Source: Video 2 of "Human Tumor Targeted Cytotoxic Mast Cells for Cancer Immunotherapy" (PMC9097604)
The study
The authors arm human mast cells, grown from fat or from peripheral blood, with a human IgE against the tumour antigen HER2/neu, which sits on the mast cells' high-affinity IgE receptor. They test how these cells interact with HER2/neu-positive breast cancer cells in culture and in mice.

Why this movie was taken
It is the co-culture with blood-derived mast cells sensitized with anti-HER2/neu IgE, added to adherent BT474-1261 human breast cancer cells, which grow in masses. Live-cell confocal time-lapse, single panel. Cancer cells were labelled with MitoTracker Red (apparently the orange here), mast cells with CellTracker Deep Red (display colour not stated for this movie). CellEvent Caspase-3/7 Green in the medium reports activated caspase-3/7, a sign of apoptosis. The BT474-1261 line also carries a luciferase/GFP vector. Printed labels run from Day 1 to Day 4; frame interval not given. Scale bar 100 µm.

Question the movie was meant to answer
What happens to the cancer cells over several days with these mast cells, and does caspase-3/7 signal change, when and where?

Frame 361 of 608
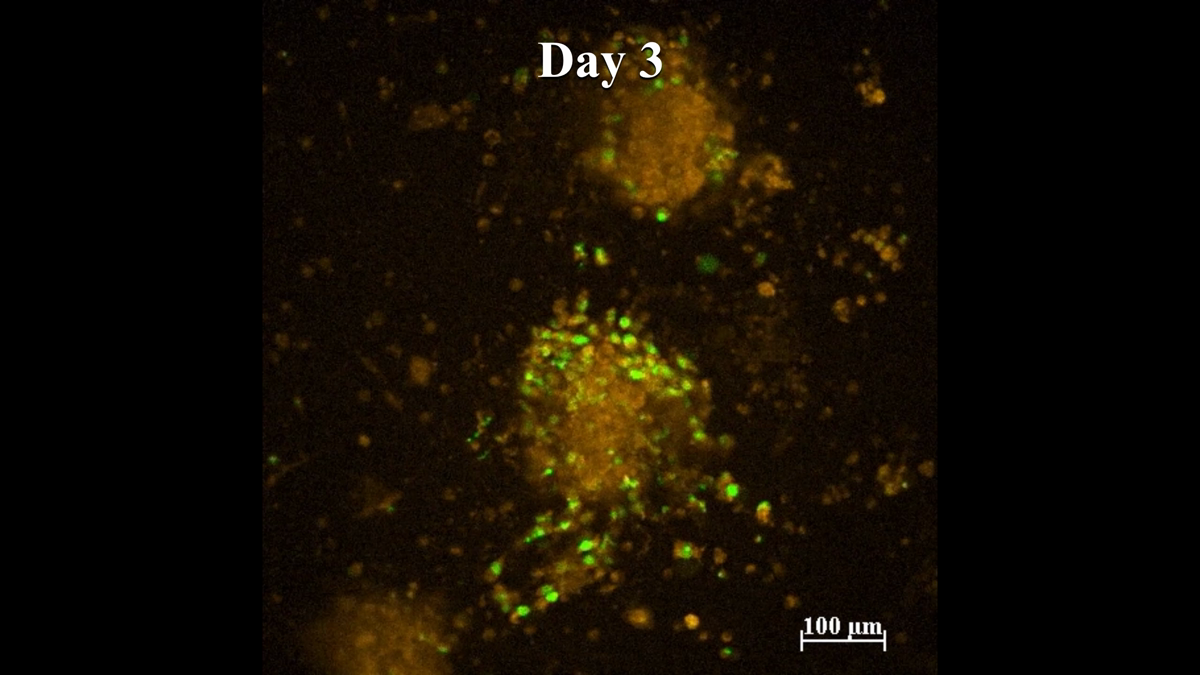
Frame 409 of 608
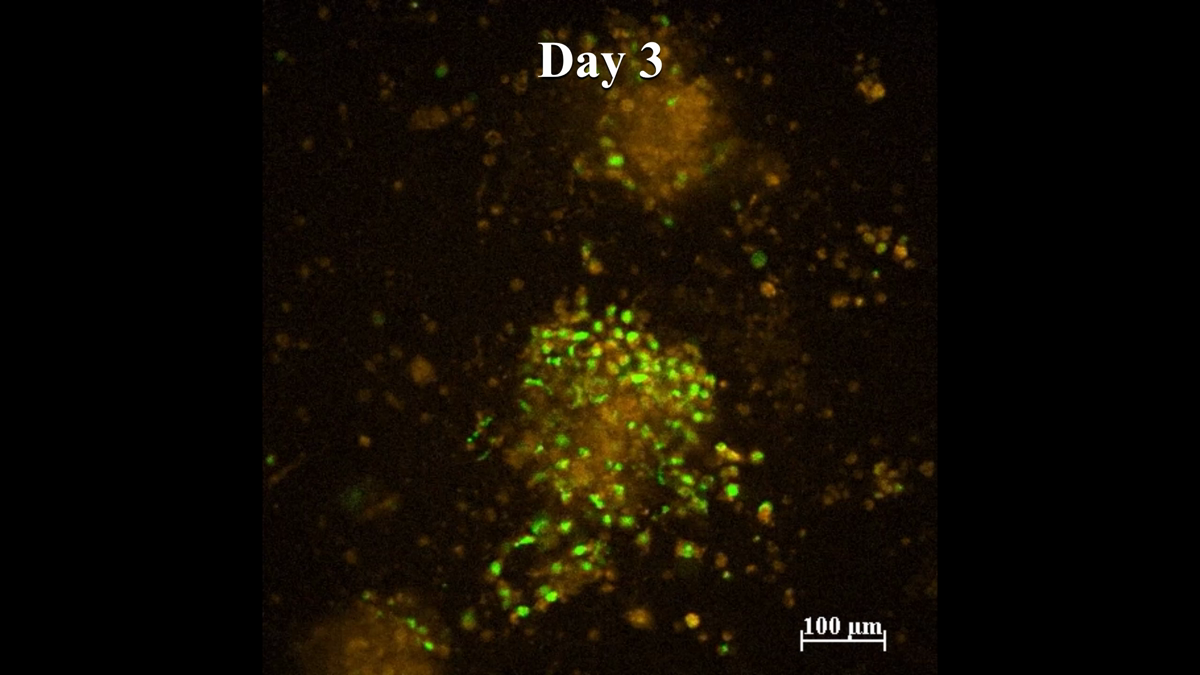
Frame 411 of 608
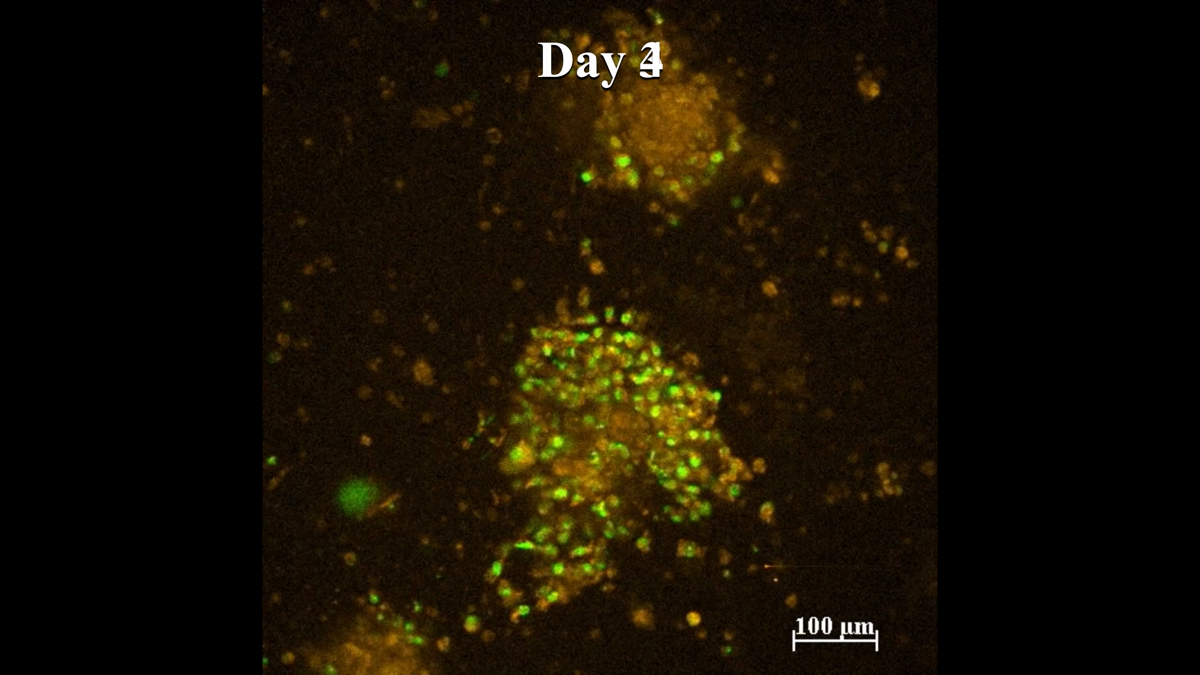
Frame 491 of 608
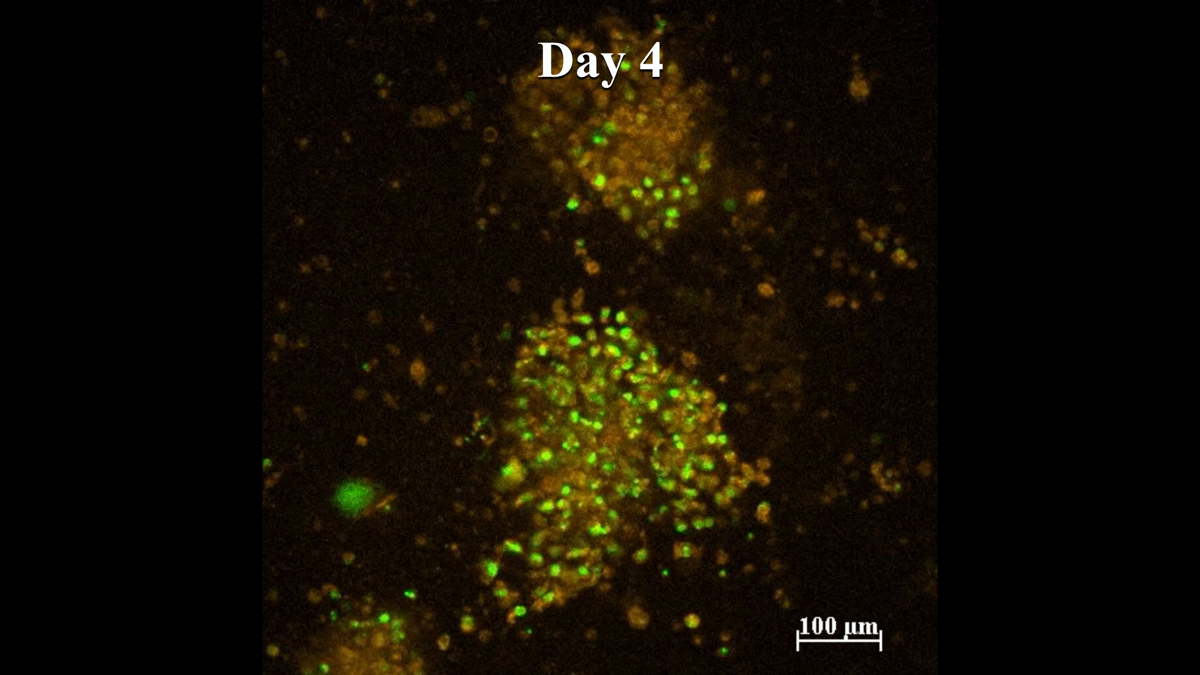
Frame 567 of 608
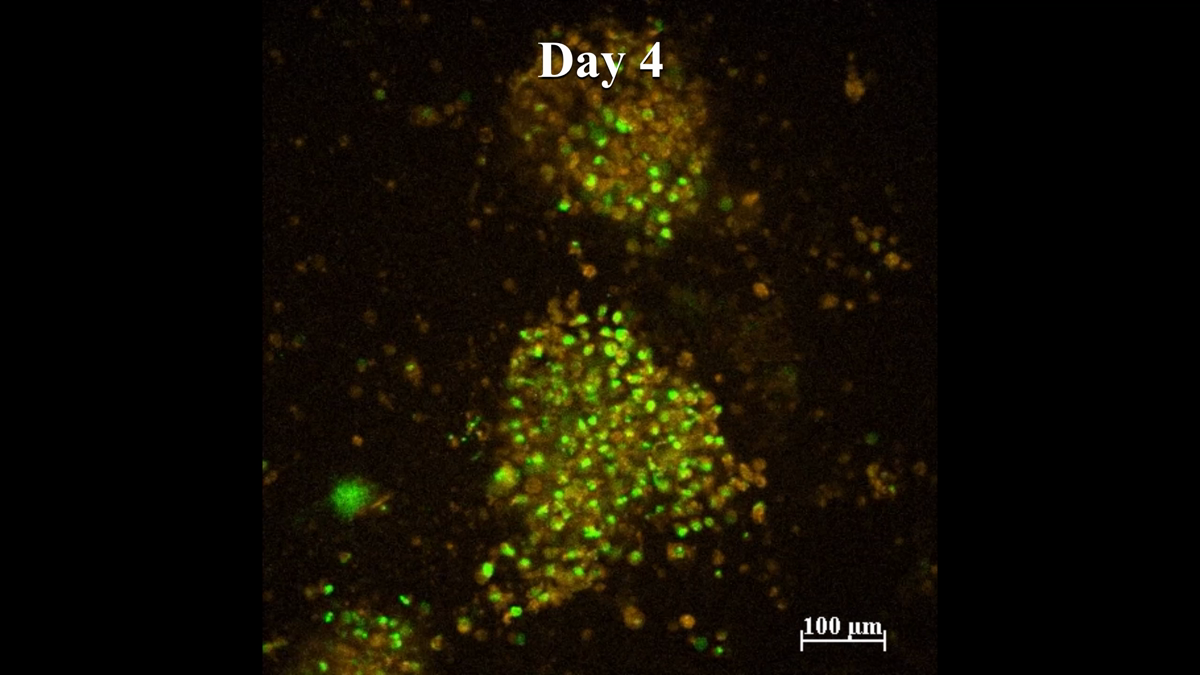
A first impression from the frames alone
Caspase-3/7 activation advances from rim to core over about two labelled days. Reporter spots first line the rim (frames 309-361), then fill the flanks and lower body (378-446), then the centre (463-601), while rim spots mostly keep their places. This looks like a slow inward front rather than random death. An inward-diffusing factor such as TNF, progressive loss of contacts, or poor reporter and dye penetration into a domed mass could each produce it. Settling of the dome into focus contributes, since the core is blurred early on.

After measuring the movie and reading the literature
Cell-death signal reaches colony centres last
In five of five breast cancer colonies measured while armed mast cells attacked them, the death signal in the imaged plane rose near the edge before it rose in the centre, although blur adds to this and the cause was not tested.

What cannot be tested comes first: these time series have no z-stack, no dye-entry control and no blocking arm. Neither the true three-dimensional order of death nor its cause can be settled here.

What is seen is an edge-before-centre order of caspase signal in the imaged plane, in 5 of 5 colonies measured. In the lower colony at frame 315, green relative to orange is 0.129 at 15-30 um and 0.019 deeper than 45 um; the two are equal by frame 519, and traced-back spots appear later with depth (n = 132, rho 0.44). The upper colony keeps a nearly green-free centre until frame 415, and the bottom-left colony does so too. Both Video 1 colonies start at an edge, the right one from one side.

Several measurements weaken the picture of a tidy front. A fixed mask gives rho 0.16 with a late left rim. The outermost 15 um often trails the next shell. Small interior specks precede everything (11 of 29 deeper than 60 um at frame 279). Spot density is level across the lower colony by frame 415, so later filling is mostly area and brightness.

Focus contributes: the core is blurred early and focus changes at 411. Blurring the rim to match halved its spot count, but its green area stayed at 0.33 against 0.056 in the core. So blur alone does not explain the lower colony; death above the plane remains possible. Poor dye entry is less likely but only weakly opposed.

I first thought loosening ran ahead of death. The tile test supports that in the upper colony (19 of 22 tiles) but not in the lower core (11 of 28, with 10 reversed), and non-specific IgE stills show loose-looking cells without visible green. I no longer claim it. TNF diffusion is plausible from the group's earlier SK-BR-3 work but equally untested, as is mast-cell entry.

Figure 3C of the source prints the sequence, with day labels that seem shifted, while Figure 3E gives totals and the passages read give no direction. Figures 2 and 7 add no time course of position. The nearest paper opened profiles NK-cell killing across spheroids and finds edge-biased death in one line, central in another. What is left is a modest new example, in mast cells, of outside-in attack.

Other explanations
1. Focus or settling of a dome is the main cause (about 25%; certain contributor). For: core contrast rises with green; focus change at 411; spot counts halve when blurred. Against: green area unchanged by that blur and about 7-fold lower green-to-orange in the core at frame 315. The blur test cannot exclude death above the plane.
2. Poor reporter entry (about 10%). For: compact domed mass. Against: specks deeper than 60 um on Days 1-2, but small, few and in a flatter colony, so weak.
3. Diffusing factor (TNF) against contact killing: cannot be told apart; both fit outside-in order. Diffusion: cell-free supernatant killed SK-BR-3 cells and TNF antibody reduced it (PMC6387946); in Video 1 bright pink pixels deeper than 30 um are few (0-0.06) while green there is high, though dim pink granules inside the right colony fall below the threshold. Contact: the paper says fat-derived mast cells penetrate. Mast cells are not separable here.
4. Loosening shields or exposes cells: supported in 1 of 2 colonies tested. Against sufficiency: in the non-specific IgE Day 5 still of Fig 7I cells look rounded and loose without visible green.
5. GFP or spectral bleed (<3%): no unmixed spots at frame 1.

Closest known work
Nearest: PMC12520373 (opened, passages): NK cells on spheroids, cell death (PI) profiled across the spheroid over time; MDA-MB-231 death mostly along the edges, KKU-213A at the centre. Same: spatial death profile under immune attack, edge-biased in one line. Differs: NK cells, PI, no mast cells or IgE. Left as new: only the mast-cell and BT474 case with a caspase reporter.
PMC6387946 (opened, passages): same group; supernatant kills SK-BR-3, TNF block reduces it; no spatial order in passages read.
PMC4422268 (opened, passages): NK cells mostly stay at the spheroid periphery.
PMC9166723 (opened, passages): first caspase event correlates with fragmentation under T-cell attack.
PMC6417026 (opened, passages): same CellEvent dye on spheroids, whole-spheroid readout.
PMC7560834 (opened, passages): layers of a spheroid differ in TRAIL sensitivity.
PMC5951939 (opened, passages): T cells destroy spheroids; no spatial order in passages read.

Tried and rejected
Loosening-before-death as a general rule: failed the tile test in the lower core, so removed from the headline. Box half-times: too dependent on box and on the 411 cut. Fixed-mask onset map: weak (rho 0.16), kept as a caveat. Spot counts alone: too blur-sensitive. First positives all at the rim: false, interior specks are earlier. Front speed: no frame interval. Mast-cell position in this movie: colour not separable.

